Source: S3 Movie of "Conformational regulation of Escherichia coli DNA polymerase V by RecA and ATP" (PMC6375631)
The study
The authors use purified proteins, not cells, to study how the mutagenic polymerase complex pol V Mut (UmuD′2C plus one RecA) is controlled, using DNA synthesis assays, crosslinking and single-molecule FRET in TIRF microscopy.

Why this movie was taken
It is one of three incubations with different nucleotide conditions. Here pol V Mut with the RecA mutant E38K/ΔC17 was pre-incubated with ATPγS, a slowly hydrolysed ATP analogue, before being added. In this protocol it is added 30 s after acquisition starts; whether the movie includes that whole period is not stated. Green: primer-template DNA with the donor dye AF555, tethered to a glass coverslip. Red: acceptor dye AF647 on RecA in the polymerase complex. Excitation is at 561 nm, so energy transfer lowers donor and raises acceptor signal; overlapping signals look yellow/orange. Single panel, two-colour overlay, 300 ms per frame, no printed clock or scale bar. Dyes can photobleach during recording.

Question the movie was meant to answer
Does the pre-incubated polymerase interact with the tethered DNA, and if so, when and how often?

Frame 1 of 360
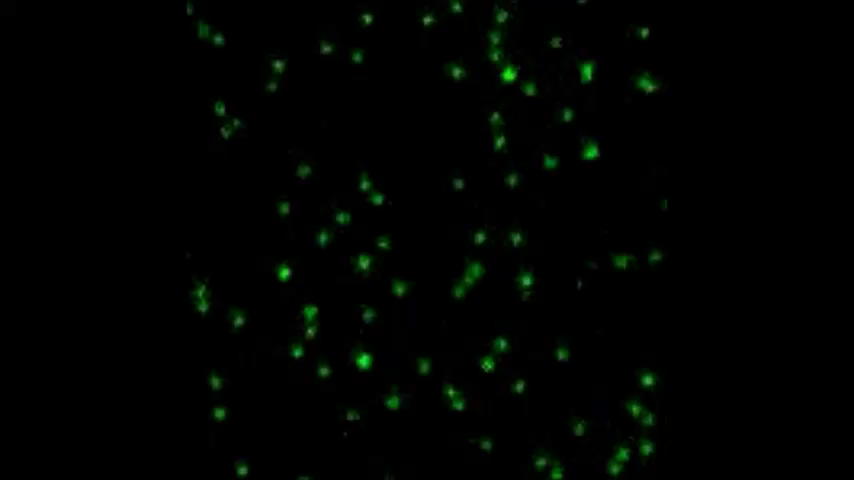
This is a minimal translesion synthesis system, reduced to one polymerase and its DNA substrate. Pol V Mut consists of UmuD′2C carrying a single RecA. From other work, it copies damaged DNA at the cost of errors during the SOS response, and it needs ATP or an analogue such as ATPγS to bind primer-template DNA. Its DNA-dependent ATPase is thought to promote release, so a slowly hydrolysed nucleotide could favour binding and prolong it. The E38K/ΔC17 RecA makes a particularly active form of the complex. The experiment asks whether this complex, pre-incubated with ATPγS, docks on DNA closely enough for AF555 to pass energy to the AF647 on RecA, within several nanometres.

At this moment the DNA appears mostly free of polymerase. Dozens of separate, fixed sites emit donor light, each probably one primer-template or a few close together where it is brighter or elongated. None shows the clear acceptor emission expected of a docked RecA. The pale centres of many spots probably reflect donor leakage into the acceptor channel, although weak transfer cannot be excluded. This fits a field before polymerase arrives, but the frame cannot establish when it is added. Unbound polymerase would be nearly invisible, because 561 nm light excites AF647 poorly.

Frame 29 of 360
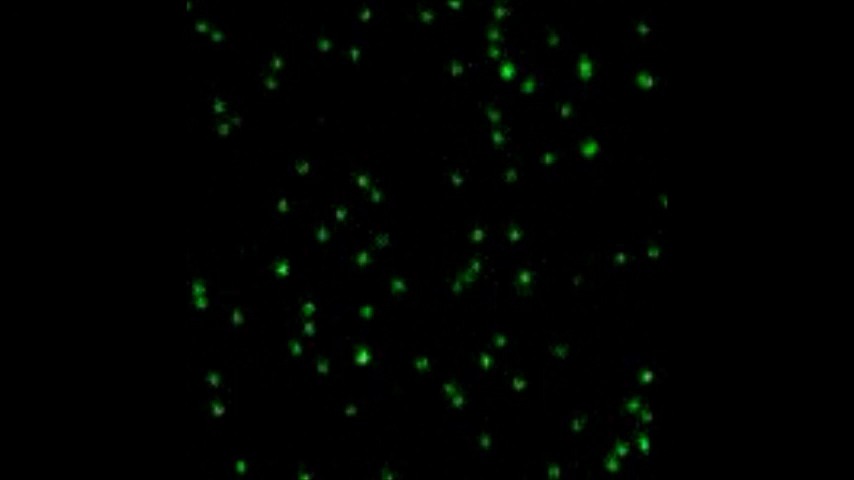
The tethered DNA still shows no sign of polymerase docking. Over these roughly 8 s, nearly all primer-templates keep emitting from AF555 at the same tether sites, and none develops sustained AF647 emission, which is what a RecA held close to the DNA should give. If the movie begins with acquisition, the polymerase would not be added until about frame 100, so this stretch would be the DNA-only baseline. That timing remains an assumption.

Two sites, one near the brightest DNA in the lower part of the field and one in a close pair near the lower edge, lose their donor signal between frames 15 and 20 and stay dark. With no acceptor rise alongside, energy transfer to RecA is an unlikely cause. AF555 probably bleached, although a broken tether would look the same. Such losses matter later: a fading donor alone cannot count as binding. Other brightness changes are within frame-to-frame flicker.

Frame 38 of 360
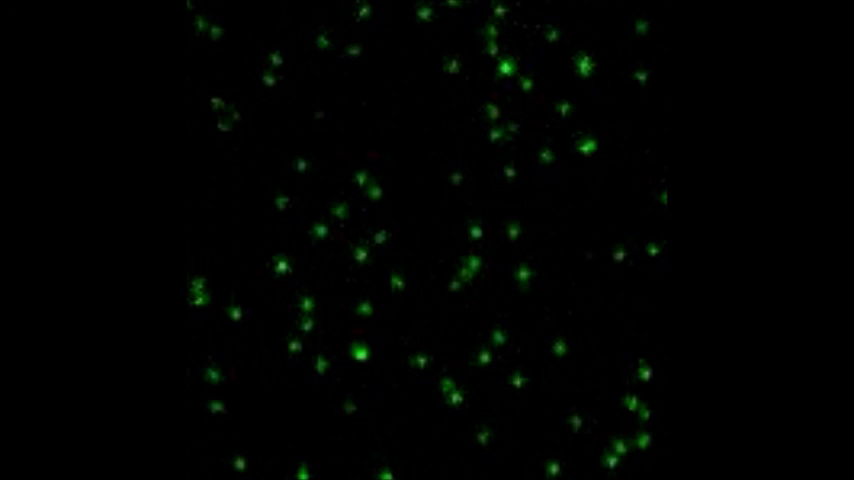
The primer-templates still appear free of docked polymerase. Over these roughly 3 s, AF555 keeps emitting at almost every tether site, and no site develops the lasting AF647 signal expected if RecA were held beside the DNA. A few very faint acceptor-channel patches appear away from the DNA for single frames. They are at the noise level and are not evidence of polymerase arriving. The whole set of DNA sites slides together by about half a spot's width with its spacing unchanged, so the coverslip or stage is moving, not the DNA; handling of the chamber before an addition could do this.

One bright DNA site, near the edge on the upper right, drops abruptly between frames 32 and 33 to about the brightness of its ordinary neighbours, and stays there. A single step to a lower but non-zero level suggests that this site held at least two donor-labelled DNAs and that one AF555 bleached or one DNA detached. This supports the earlier guess that brighter sites contain several molecules. Energy transfer to RecA is unlikely because no acceptor rise accompanies the loss. The field still behaves like a no-binding baseline, although the frames do not show whether polymerase is present.

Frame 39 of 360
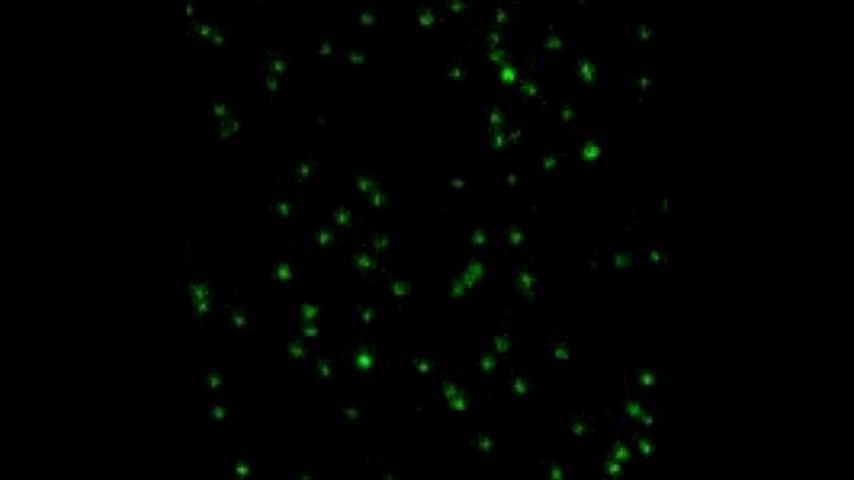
The tethered DNA still shows no polymerase docked. Between these two frames, 300 ms apart, the whole set of primer-templates jumps together by about two-thirds of a spot's width, with the spacing between sites unchanged. The jump undoes the slow slide of the last 3 s and returns the DNA to its starting positions. The DNA has therefore not moved over the glass; the coverslip or stage has been displaced and has sprung back. Pressing on the chamber while liquid is added could do this, so polymerase may be entering now. That would be earlier than frame 100, implying the movie was trimmed, but stage drift followed by refocusing, or a cut, would look the same.

No DNA site gains clear AF647 emission, so if polymerase has arrived, none is yet held close enough to show clear transfer. Sites at the lower edge dim because they slide out of view, not because AF555 bleached or transferred energy. At least one faint patch away from the bright DNA appears in both frames and shifts with the field, so, unlike the single-frame patches noted earlier, it is probably fixed to the glass.

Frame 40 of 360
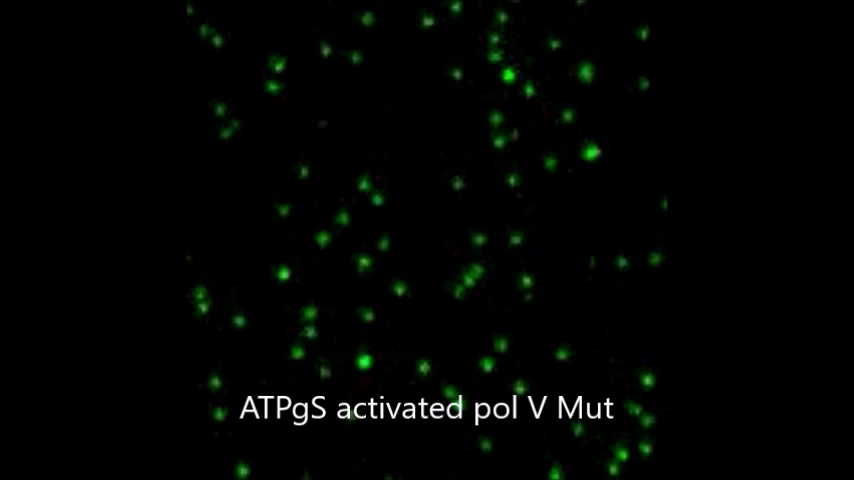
The pre-activated polymerase has probably just been added, but no primer-template yet shows it docked. The caption naming ATPγS-activated pol V Mut appears one frame after the whole-field jump, which strengthens the reading that the jump came from liquid being added. The earlier estimate of frame 100 therefore now looks unlikely: the DNA-only baseline shown is probably about 12 s, trimmed from the protocol's 30 s. The caption marks the authors' timing, not binding.

Almost all DNA sites keep their AF555 emission, and none gains clear AF647 signal. A faint acceptor-channel patch below the brightest lower DNA site is off the DNA and at noise level. A lack of docking after 300 ms is unsurprising, since the complex must still mix, diffuse to the glass and meet a primer end. Site-to-site brightness changes are within flicker, and DNA under the caption cannot be judged.

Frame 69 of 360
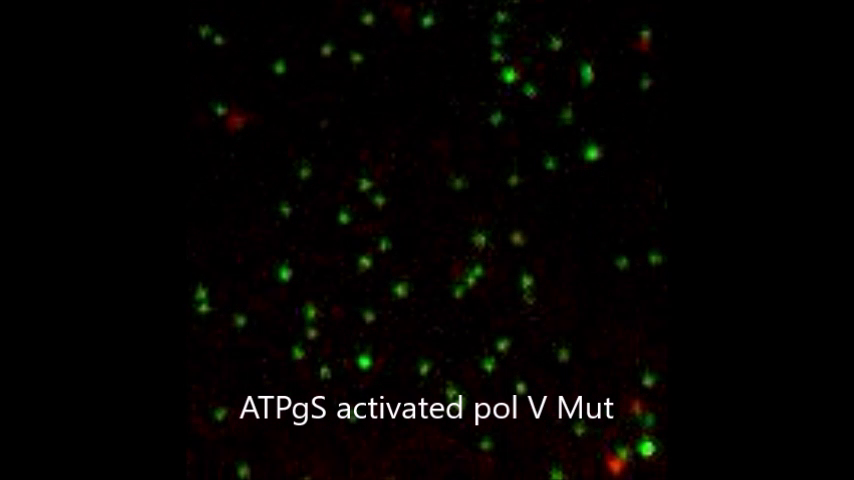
Pol V Mut has now reached the DNA, and some complexes dock close enough for energy transfer. Over about 9 s a faint AF647 haze builds up, probably polymerase in solution, followed by local acceptor bursts far above baseline noise.

The clearest are in the cluster at the lower right. One DNA about doubles its AF555 emission at frame 45, 1.5 s after the caption appears, emits in both channels at 49 and only from AF647 at 50. It then goes dark in both until strong AF647 signal returns there at 67–69. AF555 was probably in a dark state meanwhile, because a DNA simply left by polymerase should emit as donor. The brightening before transfer could be first contact, since protein binding moderately enhances AF555 in another DNA system (PMC6506533). Its neighbour swaps to AF647 signal at 64–67, then emits brighter AF555 from 68, a stay of about 1 s. That reversal argues against AF555 bleaching. On the left, a dim donor is replaced by AF647 signal from frame 60 through 69, a longer stay.

Not every burst is docking: the patch at the upper edge has no visible donor, so it may be polymerase stuck to glass or on DNA with bleached AF555. Several donors vanish without acceptor gain, probably by bleaching. Most DNA remains unoccupied.

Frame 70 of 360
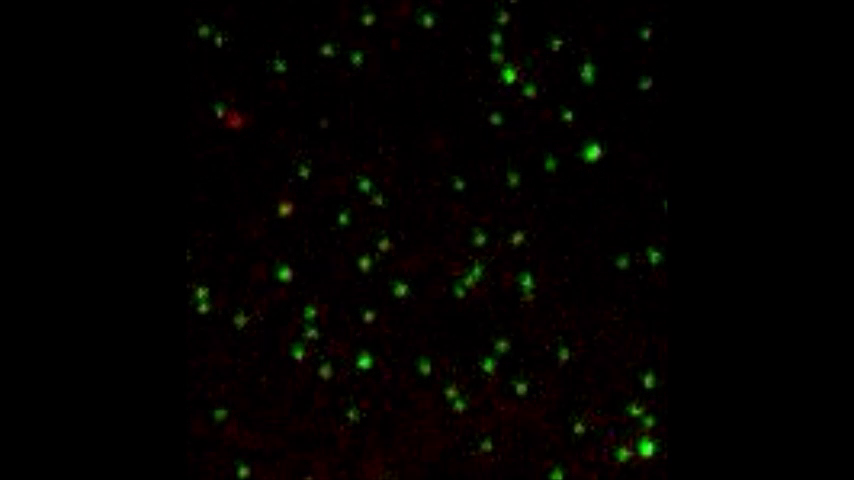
Several pol V Mut encounters end within this single 300 ms step while one new one appears, so some complexes hold transfer only briefly. The cleanest ending is in the lower-right cluster: the upper-left DNA site loses its AF647 signal and regains clear AF555 emission at the same spot, as expected if RecA left. AF647 blinking or bleaching would also restore the donor, so release is likely but not proven.

The strongest AF647 burst in that cluster also disappears. It lay on the DNA that brightened and transferred at frames 45–50, within the small constant offset between the two channels, so it was probably docked polymerase rather than protein beside the neighbouring donor. That DNA now emits in neither channel. Because loss of RecA or of AF647 alone would restore the donor, AF555 has probably entered a dark state again and the ending of this stay is hidden. A burst at the upper right, about a spot's width from the nearest donor, vanishes too and is not secure docking.

On the left, one previously donor-like primer-template now emits in both channels at the same position, a candidate new docking with partial transfer. The longer-lived AF647 site above it persists, dimmer. DNA uncovered by the caption's removal is donor-bright, with no clear docking.

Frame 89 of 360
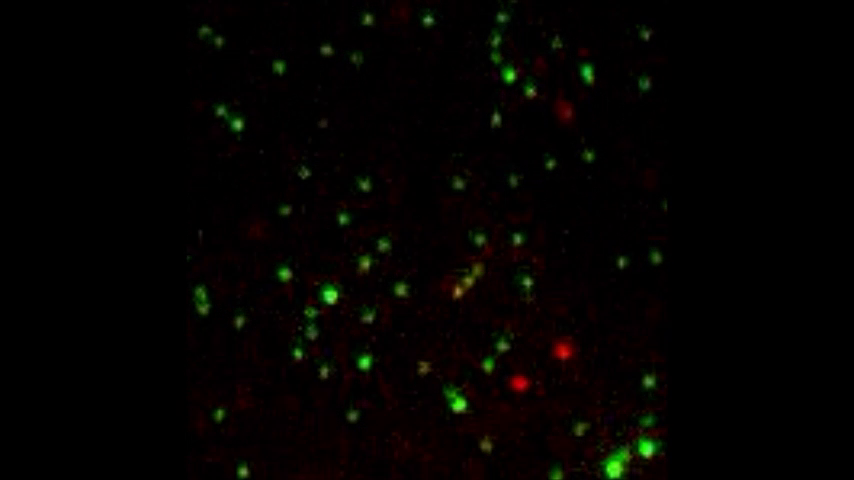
Pol V Mut now stays on some DNA for seconds. Two primer-templates, at the upper right and lower right of centre, swap AF555 for AF647 emission by frame 79 and still show it at 89, at least 3 s later. A third, beside the latter, swaps at 89. The three-site chain's lower end transfers briefly at 79–80 and again from 87. Donor loss with acceptor gain at one spot is the expected mark of docking. In the lower-right cluster the donor-dark DNA transfers again at 72–74, then emits very brightly from AF555 from 75 on.

The long-lived AF647 site on the left gives way to AF555 emission several times brighter than before at 85, confirming live DNA there and a stay of about 7.5 s. A donor brighter than the free DNA suggests that polymerase remains beside it with AF647 dark, so this may not be release. Another lower DNA doubles its AF555 signal at 73 without transfer. The partial-transfer candidate below the left site lasted one exposure. Slow ATPγS hydrolysis could explain the longer stays, but this movie alone cannot show that.

A very bright donor drops without acceptor gain at 75, probably bleaching. A bright donor appears at 89 where none was seen, perhaps AF555 leaving a dark state, or DNA landing.

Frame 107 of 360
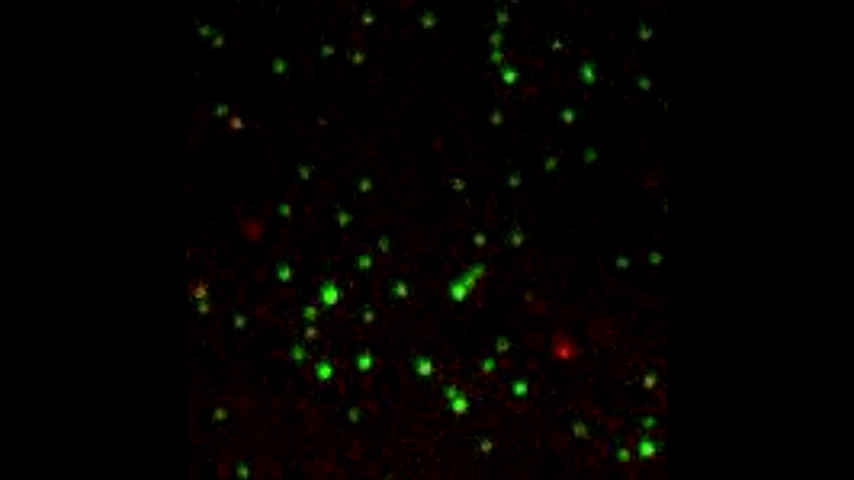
Pol V Mut keeps docking and leaving transfer, with stays from one exposure to many seconds. The upper-right complex ends at frame 90 after about 4 s, returning to its ordinary donor level, as release predicts. One of the lower-right pair ends at 101 after about 7 s, and its donor returns twice as bright as before docking. Its partner remains acceptor-bright throughout.

The three-site chain gives clear transfer: its two ends are acceptor-bright at 90–97 while the middle stays donor-bright. The upper end then returns to its ordinary level, but the lower end is nearly three times brighter than at the start. A lower DNA shows AF647 signal only at 90 and is donor-bright from 91 onward; another brightens at 103 without transfer. At 107 the left-hand DNA turns mixed again, a candidate docking on a donor that was already enhanced.

Enhanced AF555 therefore accompanies docking at several sites. In the companion movie without ATPγS almost no donor brightens this way, so polymerase beside AF555, with AF647 dark or too far for transfer, is more likely than dye behaviour alone. A very bright lower-right donor vanishes at 100 without acceptor gain, probably by bleaching.

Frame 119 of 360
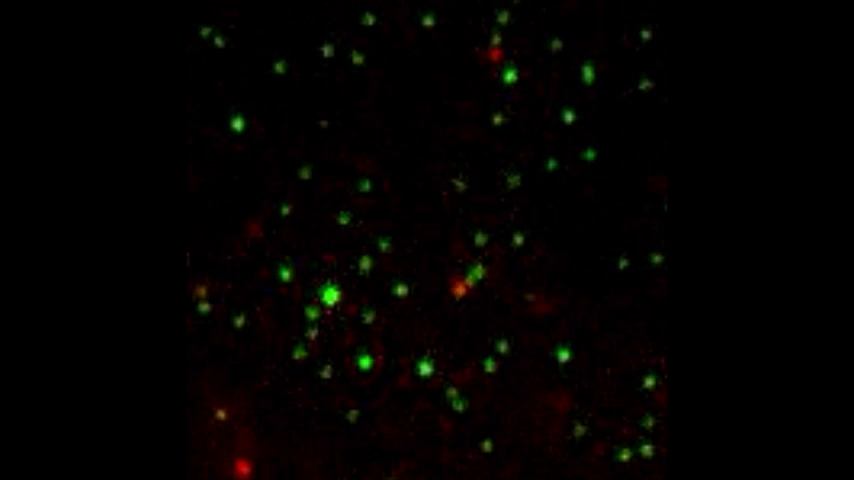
Pol V Mut is now turning over on individual DNAs, and some are engaged more than once. The lower end of the three-site chain, occupied earlier, shows transfer again at 111 and 113, returns to bright AF555 by 115, then becomes acceptor-bright at 116–119. This fits release and rebinding, though AF647 blinking during one continuous stay would look the same.

The long-lived complex at the lower right ends at 112 after about 7 s, and its AF555 then emits at more than twice its free level, as if polymerase stayed after AF647 went dark. In contrast, the left-hand candidate from 107 lasts under a second, and a site left of centre shows acceptor only at 109. Two new swaps, in the upper DNA column from 117 and near the lower-left edge from 115, persist at 119. Transfer dwell times therefore vary widely.

Two enhanced lower donors fall back without acceptor gain, one at 110 and the bright lower-right one at 118, each to about the level it had before polymerase arrived. That fits polymerase leaving better than bleaching, which would leave a lone donor dark. Other donors vanish completely, probably by bleaching.

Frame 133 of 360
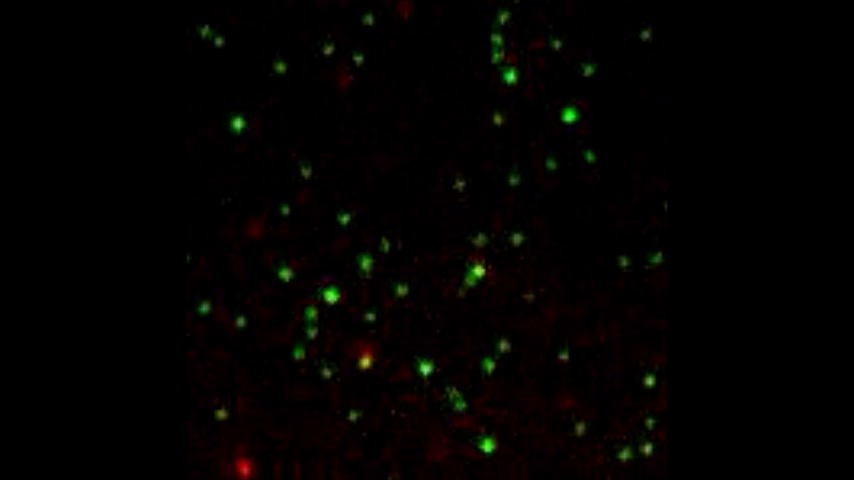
Pol V Mut continues to dock and leave at different sites, with both short and sustained stays in these 4 s. The shortest is at a dim DNA near the lower edge: it is strongly acceptor-bright at frames 129–132, then bright in AF555 at 133, an engagement of about 1 s. Its donor ends nearly three times brighter than before, so polymerase may still be beside it with AF647 dark.

The upper-column complex ends by 121 with recovery to its ordinary donor level. The lower-right DNA that stayed bright after transfer drops back to its free level at 121–122, as if polymerase has now left, while an upper-right DNA doubles its AF555 signal at 121–122 without transfer, a possible contact. The lower-left-edge complex persists throughout, now at least about 5 s. A bright donor left of centre dims and gains AF647 signal between 124 and 126, still there at 133. Residual donor and a slightly offset acceptor suggest partial transfer, or one occupied DNA among several.

At the chain's lower end, transfer passes through intermediate levels before donor recovers by 128, perhaps from a shifting complex; its AF555 then all but vanishes at 133, from bleaching or a dark state. One left-edge site alternates between channels, then loses both, consistent with AF555 bleaching or DNA loss.

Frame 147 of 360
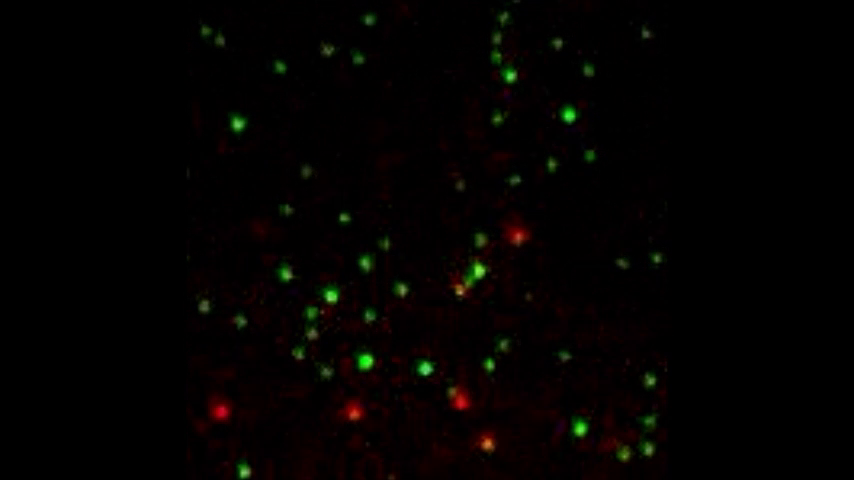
Pol V Mut is occupying more DNA than in any frame I have described: about six primer-templates show acceptor signal at once. Four of them gain it within the last second. Clustering of so few events may be chance.

Two earlier stays end with strong AF555 recovery, left of centre by 138 after about 4 s, and near the lower-left edge by 140 after about 7.5 s. A complex at right of centre, docked at 134, still holds. Near the lower edge, a bright donor turns mixed at 135, then somewhat more acceptor-rich, suggesting the complex settles closer or additional DNAs at that site fill.

At the far lower left, a dim donor more than doubles in brightness at 136, turns mixed at 145 and is acceptor-dominated from 146. Nearby protein moderately enhances AF555 in another DNA system (PMC6506533), so this probably shows contact for some 3 s before close docking, though dye recovery is possible; another donor, at the lower right, brightens at 147 without acceptor.

The chain's lower-end donor returns at 145 after about 3.6 s dark and then gains acceptor, so AF555 there had been in a dark state, not bleached.

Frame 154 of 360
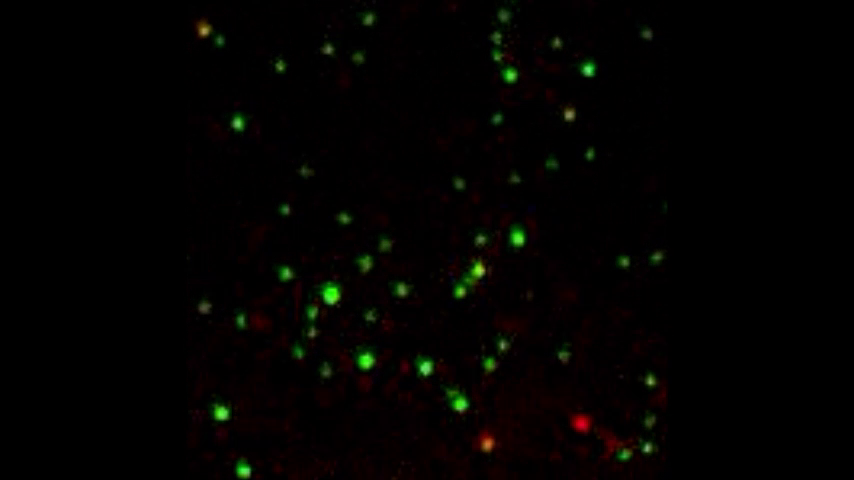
Pol V Mut turns over quickly here: occupancy climbs to about eight DNAs at frame 149, the most so far, then falls to about three by 154. Three DNAs become acceptor-bright at 148–149, two at the upper right and one at the lower right that had brightened just before. The two upper-right stays last only about 1.2–1.5 s, and the lower-right one holds.

Two of the lower, newly occupied DNAs regain strong AF555 by 153 and 154, after roughly 2 s, while the right-of-centre complex ends at 149–150 after nearly 5 s. The upper-left DNA turns mixed at 153–154. Mixed emission for one frame during a switch may simply mean the change fell within a 300 ms exposure. The lower-edge site stays mixed, so partial transfer or several DNAs suits it better.

One acceptor-bright lower-left site flashes bright AF555 at 150 and loses both signals at 151, so transfer ended first and AF555 bleaching or DNA loss followed. At most of these endings the donor returns brighter than before docking, including at both upper-right sites. Polymerase remaining nearby after AF647 goes dark could do this, so such endings may not be release.

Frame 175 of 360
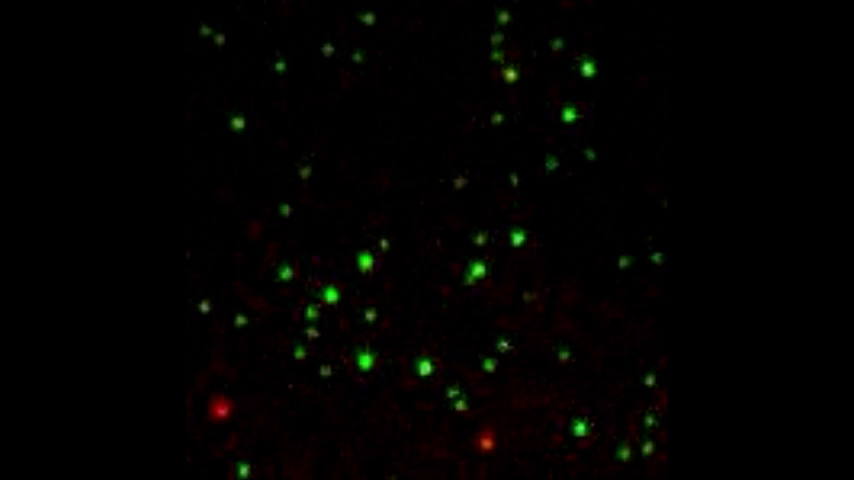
Pol V Mut keeps exchanging between DNAs, now with only about two or three occupied at once. At the lower-left edge one stay runs from 158 to 163, about 1.8 s. A left-hand DNA shows transfer from 164 to 174 and regains AF555 by 175, and another below it is acceptor-bright from 167 onward apart from one frame. The lower-right complex ends at 163–164, after nearly 5 s. The upper column starts a candidate engagement at 175.

At the lower-edge site the mixed state ends after about 8 s, when AF555 shines alone at 162–163. From 164 the same DNA is almost wholly acceptor-bright. Either a second polymerase has docked in a closer position, or the first one's AF647 blinked and RecA then settled nearer; the interruption means the two states need not be one stay.

The upper-left DNA returns bright only at 157 and is back at its original donor level from 158. Polymerase lingering briefly after its AF647 went dark, then leaving, would do this.

Left of centre, a donor brightens at 164 and shows AF647 signal for a single frame at 173, so acceptor-dark or poorly placed polymerase is likely there. Several donors disappear without acceptor gain, probably by bleaching, steadily reducing the DNA that can report binding.

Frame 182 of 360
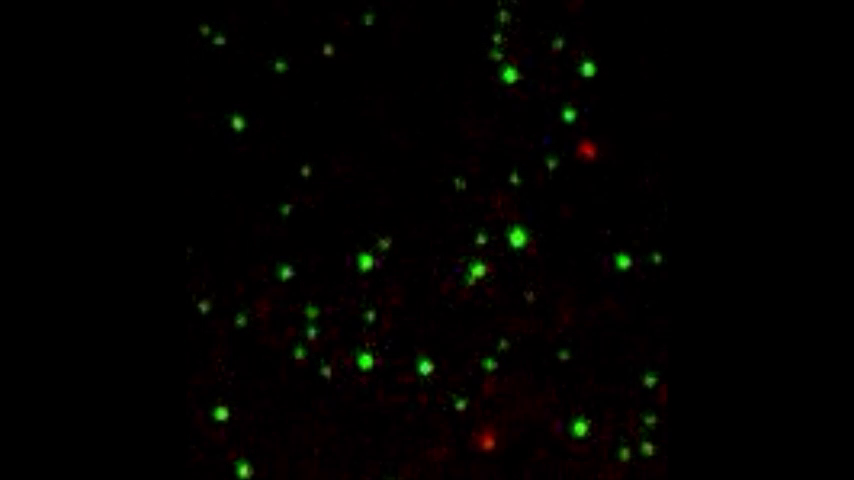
Pol V Mut keeps turning over, with stays from one exposure to many seconds. The lower-left DNA regains strong AF555 by frame 179, ending a stay of about 3 s with one donor-bright frame in it. The upper-column candidate from 175 is already donor-bright at 176. Another DNA in that column shows acceptor only at 180, an encounter of under about 0.6 s, while the lower-edge site still holds the acceptor-dominated state it entered at 164, now for over 5 s.

The new engagement, at the upper right, has a telling order: its dim donor brightens at 179, then gives way to AF647 emission at 180–182. This repeats the far lower-left sequence at 136–147 and supports initial contact that enhances AF555 before close docking. Two other DNAs, right of centre and farther right, brighten at 180 without transfer; acceptor-dark or poorly oriented polymerase could explain this, as could dye recovery.

One bright donor left of centre vanishes between 175 and 176, and a few dim ones later, without acceptor gain, probably by bleaching.

